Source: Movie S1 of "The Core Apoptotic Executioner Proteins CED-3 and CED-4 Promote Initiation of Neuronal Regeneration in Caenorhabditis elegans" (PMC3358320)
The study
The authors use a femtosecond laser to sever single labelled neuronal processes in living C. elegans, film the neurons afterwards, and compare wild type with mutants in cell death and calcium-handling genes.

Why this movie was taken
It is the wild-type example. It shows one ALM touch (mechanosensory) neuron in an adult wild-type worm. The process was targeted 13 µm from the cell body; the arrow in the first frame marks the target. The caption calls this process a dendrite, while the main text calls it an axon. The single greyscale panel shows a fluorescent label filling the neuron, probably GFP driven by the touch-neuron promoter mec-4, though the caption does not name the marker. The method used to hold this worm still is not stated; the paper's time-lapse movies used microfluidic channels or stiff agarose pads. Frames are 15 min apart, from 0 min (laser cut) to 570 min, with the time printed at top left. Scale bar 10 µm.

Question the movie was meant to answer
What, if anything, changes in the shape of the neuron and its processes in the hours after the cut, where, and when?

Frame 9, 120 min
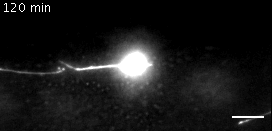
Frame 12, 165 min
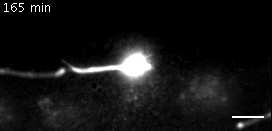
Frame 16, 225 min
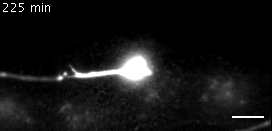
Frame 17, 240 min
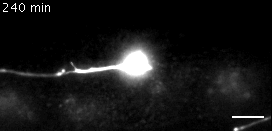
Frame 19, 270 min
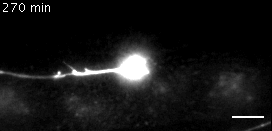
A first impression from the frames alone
The lasting stalk leaves along a direction probed by earlier short-lived branches. Seen: the angled branch at 120-165 min, its regrown versions at 225-285 min and the stalk from 360 min on all leave near the stump end, on the same side and at a similar angle. The blunt tip that followed the old path at 300-315 min is not the route kept. At 315 min the angled branch has a broad triangular base, so the winner may come from it. Inference: failed probes may leave a cortical mark, adhesive trail or microtubule bias, or a tissue groove may channel every attempt.

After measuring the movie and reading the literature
Lasting regrowth runs where an early branch pointed
In one worm touch neuron the regrowth that lasted after a laser cut ran on the same side and at roughly the angle of an earlier thin branch, but a brighter arm along the old path lay beside that branch and may have swung over, so the movie does not show that early branches set the final route.

Early probes cannot be said to set the final route from this material: only 1 of 1 neuron was followed to a lasting stalk, neither of the 2 other movies reaches that stage, and which arm became the stalk cannot be traced across the decisive gap.

What is seen is a real resemblance. In 18 of 18 early frames the branch lies on the side later taken by the stalk; 15 are within 15° and 11 within 10° of the final mean of 37°. The early angle itself climbs from 14-29° to 40-55°, so 'similar' is fair and 'the same' is not. The frames come from one neuron and are not independent.

Two parts of the reader's account do not hold firmly. The early branches are not shown to be separate failures: a spike is visible in every frame from 120 to 315 min, though very short and at another focus at 210 min. Nor was it the only route: from 165 min an arm followed the old path. At 240-300 min that arm was the brighter one in 8 or 9 of 9 placements of the measuring point, and at 315 min in all 6 that gave two arms; before 240 min it was not.

The change falls between 315 and 330 min, when the worm also changed shape. Light in the old-path wedge fell from 5721 to 3361 and rose from 699 to 3341 at 5-30°. This resembles the reader's own refuting case, a tip swinging sideways. I put it a little under even. Much speaks against certainty: the side spur that would be the old branch is distinct in only 3, 6 and 8 of 9 placements at 345-375 min and in 1 of 9 soon after; small placement shifts move angles by 15-25°; 10-18% of local pixels are saturated at 315-330 min; and a stump landmark gives opposite answers depending on tissue shortening. Thickening of the early branch is nearly as likely.

In wild-type Movie S2 the process stays on one side in 19 of 19 measured frames, but its angle drifts by tens of degrees. In ced-3 Movie S3 the first probe goes the other way and both ends curl round a faint body in the gap. Surroundings or the lesion could set the side; this is inference, and Movie S1 shows no such body.

The source paper, the nearest work opened, already says spike-like filopodia come first and axonal extension follows, citing this movie. Twelve figures opened plot no direction. What is left as new is one match of side and angle. Memory, trail and microtubule bias are untested. Fast, unsaturated three-dimensional imaging of many cut ALMs would decide.

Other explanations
1. The early branch itself persisted and thickened into the stalk (about 35-40% for origin). For: same side in 18 of 18 frames, a spike in every frame at 120-315 min, broad base at 315, bend at the scaled root. Against: dimmer arm at 240-315 min; would have grown from 3.6 to about 10 µm in 15 min. This would be persistence, not memory of failed probes.
2. Tissue groove, substrate or lesion edge channels every attempt (about 35% as cause of the shared side; overlaps with the best explanation). For: S2 side constant in 19 of 19 frames; S3 ends bend round a gap body. Against: the old path was also used at 165-315 min; S2 angle drifts; no tissue marker; no lesion body in S1.
3. Cortical mark, adhesive trail or microtubule bias left by failed probes (about 8%). For: side and rough angle match. Against: no complete retraction shown; at least two directions probed; no actin, microtubule or adhesion label.
4. Coincidence (about 20% that side and angle mean nothing): one neuron, two or three probed directions, so a match is often expected.
5. Artefact, drift or repeated frames: rejected for the branch's existence (peaks exceed the blank null in most frames, all consecutive frames differ). Projection and body bending remain real limits on angles.

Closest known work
NEAREST, opened: PMC3358320 (source). Same neuron and same movie; reports spike-like filopodia first, then axonal extension. Left as new: only that, in 1 of 1 neuron, the kept stalk shares the side and rough angle of an early branch while a brighter old-path arm coexisted.
PMC8714070 (passages opened): cultured mouse hippocampal neurons; branches from filopodia persist, those from lamellipodia or growth-cone splitting collapse. Same idea that precursor type foretells which branch lasts; no injury, no direction.
PMC3780720 (passages opened): zebrafish lateral-line axons keep their regrowth path with Schwann cells and wander without; surroundings steer regrowth; no probe-to-final-angle test.
PMC4892358, PMC4596636 (passages opened): microtubule growth in C. elegans touch-neuron regeneration; no branch-angle data in the passages read.
PMC9618706 (passages opened): semaphorins restrict C. elegans regeneration; no per-probe direction in the passages read.
PMC6531543 (abstract only): PHR directs zebrafish axon regrowth along the former path.

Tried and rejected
Stump bump as fixed landmark: unscaled distances favour the spur being the old branch, scaled ones favour the bend being the root; inconclusive because the worm shortened. Automatic root finding in S2 failed, replaced by hand-placed roots. First S2/S3 gallery failed. Distal axis as reference dropped after it slid and gave an outlier at 255 min. Jitter of the root weakened the spur and the climbing-angle evidence but upheld the brighter old-path arm at 240-315 min. Searches for repeated probing, path memory and scar avoidance gave no direct match.

